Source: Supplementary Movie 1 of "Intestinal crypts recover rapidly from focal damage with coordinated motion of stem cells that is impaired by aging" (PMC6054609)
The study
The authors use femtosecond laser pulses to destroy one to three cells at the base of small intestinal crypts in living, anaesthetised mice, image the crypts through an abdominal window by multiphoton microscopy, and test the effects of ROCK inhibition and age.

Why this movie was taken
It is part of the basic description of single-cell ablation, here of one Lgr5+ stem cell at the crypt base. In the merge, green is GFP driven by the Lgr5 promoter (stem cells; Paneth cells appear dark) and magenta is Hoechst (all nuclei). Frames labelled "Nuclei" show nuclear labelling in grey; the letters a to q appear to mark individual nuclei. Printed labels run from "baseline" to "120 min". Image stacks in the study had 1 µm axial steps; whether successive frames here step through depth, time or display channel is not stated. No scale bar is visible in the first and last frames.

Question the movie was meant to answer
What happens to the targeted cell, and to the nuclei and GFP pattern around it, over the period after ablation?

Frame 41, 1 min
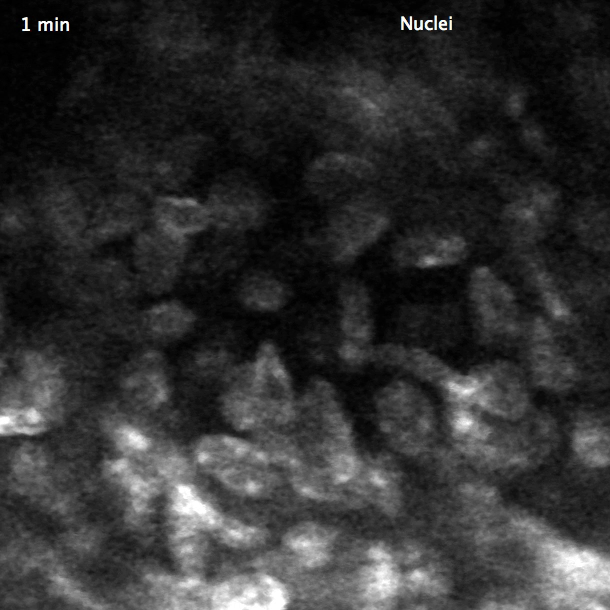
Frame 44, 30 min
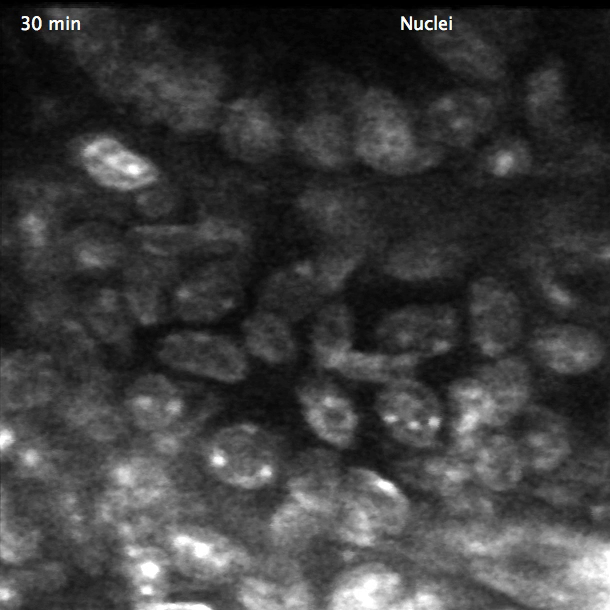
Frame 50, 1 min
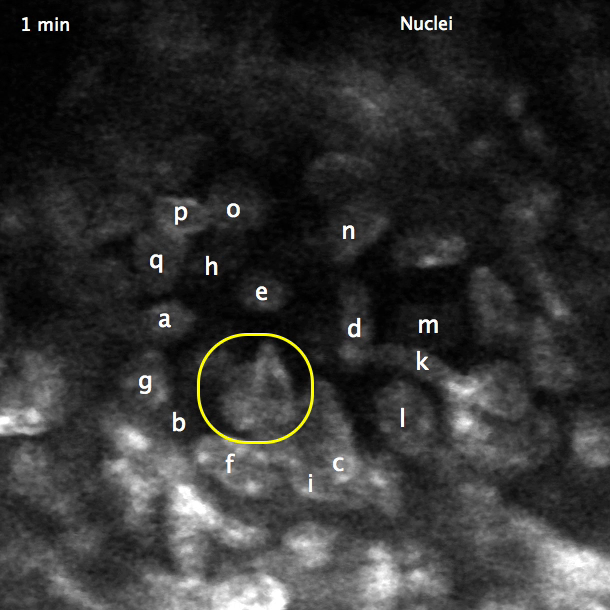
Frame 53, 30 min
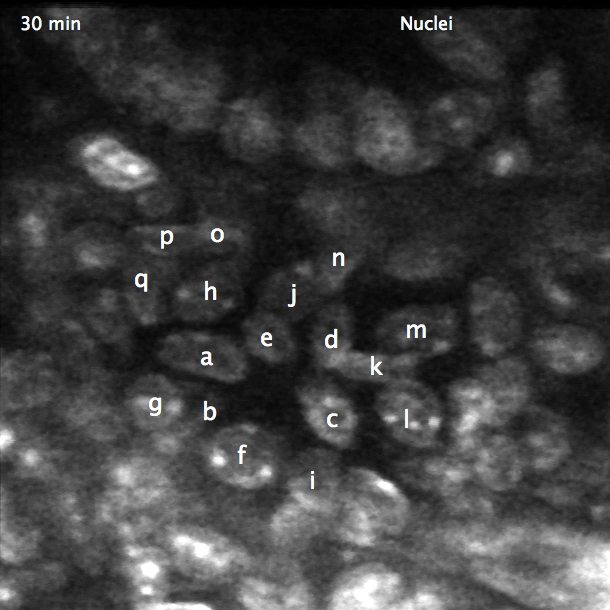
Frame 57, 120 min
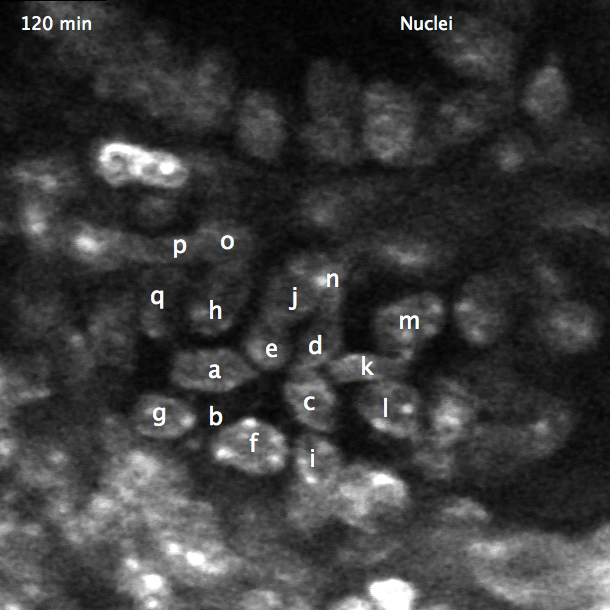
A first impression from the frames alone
About 15 minutes of delay, possibly with slight widening, before abrupt convergence. Seen: GFP leaves the target by 1 min and its nucleus is condensed by 10 min, yet the outer ring does not close by 15 min and e and d sit no nearer, perhaps slightly farther out. The enclosed area then roughly halves between 15 and 30 min and keeps falling more slowly to 60 min. Inference: the dying cell or its injured neighbours may swell and prop the site open, the ring may need time to assemble actomyosin, or convergence may be released when the central cluster leaves the plane. The disappearance of the cluster and the convergence fall in the same sampling interval, so their order is unknown. Depth changes make the widening uncertain.

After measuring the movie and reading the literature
Gut crypt wound closes mainly after fifteen minutes
In the one mouse gut crypt filmed here, five cells around a laser-killed stem cell had not closed the gap at 15 minutes, though two had begun to move in, and all five were closer by 30 minutes; whether the gap first widened, and what caused the wait, cannot be told.

What could not be tested comes first: this file has one crypt, no depth record, no membrane or myosin marker and no sample between 15 and 30 min, so the cause of the wait is open.

What is seen is simple. After one Lgr5+ stem cell at the crypt base is destroyed, the ring of five neighbouring nuclei (a, e, d, c, f) encloses 1.01-1.09 of its starting area at 15 min, about 0.5 at 30 min and 0.30-0.37 at 60 min, with the authors' letters and with my own centres. Between 15 and 30 min, 5 of 5 nuclei move toward the ring's centre. Leaving out any one nucleus keeps the pattern. Most closure therefore follows the 15 min frame, as the first reader said.

Two parts of the observation do not hold as written. "Abrupt" is not shown: 2 of 5 nuclei (a and c) were already moving in between 10 and 15 min, at about their later speed, though some of that motion is shared with a nucleus inside the ring. Fits prefer a delay, but onset may lie anywhere from 2 to 29 min across four analyses. "Widening" is undecided: nucleus e sits farther out in both sets, d does not; a second ring of cells grows equally, and the 1-15 min frames lie at another depth. A broad expansion of the base is not excluded. Depth is unlikely to explain the closure, since the 15 min frame resembles the 30 and 50 min frames about as much as the 10 min frame.

The likeliest reading is ordinary extrusion with an occupied first phase. At 10-15 min a condensed core and several unlettered nuclei fill the ring; at 30 min they are gone and debris is in the upper layer. In the paper's other figures damaged area at the base is also larger at 10-30 min than at 1 min. This does not show swelling or propping, and a and c moving while the cluster is present argues against a strict block. Slow assembly of a contractile ring remains possible.

The source paper states the 10-30 min loss of the nucleus and shows this crypt open at 10 and converged at 30 min, but gives no ring measurement or lag and calls the response immediate. Delayed or two-phase closure is known from cultured sheets and zebrafish skin. What remains new is a small measurement in one crypt. Volumes every minute to 35 min at fixed depth, with and without ROCK inhibition, would decide it.

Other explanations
1) Optical plane. Depth differs at 1-15 min and the second ring grows equally. Likely (about 65%) source of the apparent widening, but top-band tissue shifts down while e, h and n sit higher, so a whole-base change is possible. As the whole effect about 15%: 15 min resembles 30 and 50 min, yet the ring is 0.36-0.52 there. Against me: no z-position is given; display is usually a 5-frame average and about 20% of frames were deleted for motion.
2) Time to assemble the contractile machinery, about 20%. For: clearance depends on ROCK. Against: after a femtosecond hit in zebrafish embryo skin a ring forms in about 120 s (PMC5665469), though tissue differs. Suppl Fig 4 (ROCK inhibition) shows no ring nuclei and was not measurable.
3) Closure steady from the first minutes, about 10%. Fits worse in 4 of 4 series, but normalised onset may be 2 min.
4) Letter placement: under 5%; my centres give the same curve, though I placed them by eye and not blind.

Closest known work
PMC6054609 (source, opened): nearest; same crypt and same 10-30 min loss of the nucleus, convergence visible in Fig 1g. Left as new: only the ring measurement, including the 15 min point.
PMC7810754 (opened in passages): laser-induced extrusion in MDCK; basal sealing complete in 30 min, before apical closure. Same time scale; flat culture.
PMC5665469 (opened in passages): femtosecond hit on one zebrafish embryo epithelial cell; ring at about 120 s, then tightening; about 100 s extra delay when contraction is weakened. Same injury, much faster.
PMC4309897 (opened in passages): HaCaT gaps of 100 um; a first phase needed to reorganise and build cables, then a rapid second phase; forces first point outward. Similar two-phase shape; far larger gaps.
PMC8998079 (opened in passages): colonoid single-cell ablation, quick rearrangement, no crypt dilation; no early closure curve in passages read.
PMC11342180: listing only.

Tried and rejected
Widening as a demonstrated local event: not accepted, but broad expansion not excluded. My earlier use of Fig 5e against widening was wrong: it has no point before 30 min. Abrupt release at 15 min: not accepted, since a and c already move. Whole effect as focal artefact: unlikely on the 15/30/50 min match. First drift scan saturated its shift range, replaced by; a check output was truncated. Searches found no separate report of this lag in crypts.

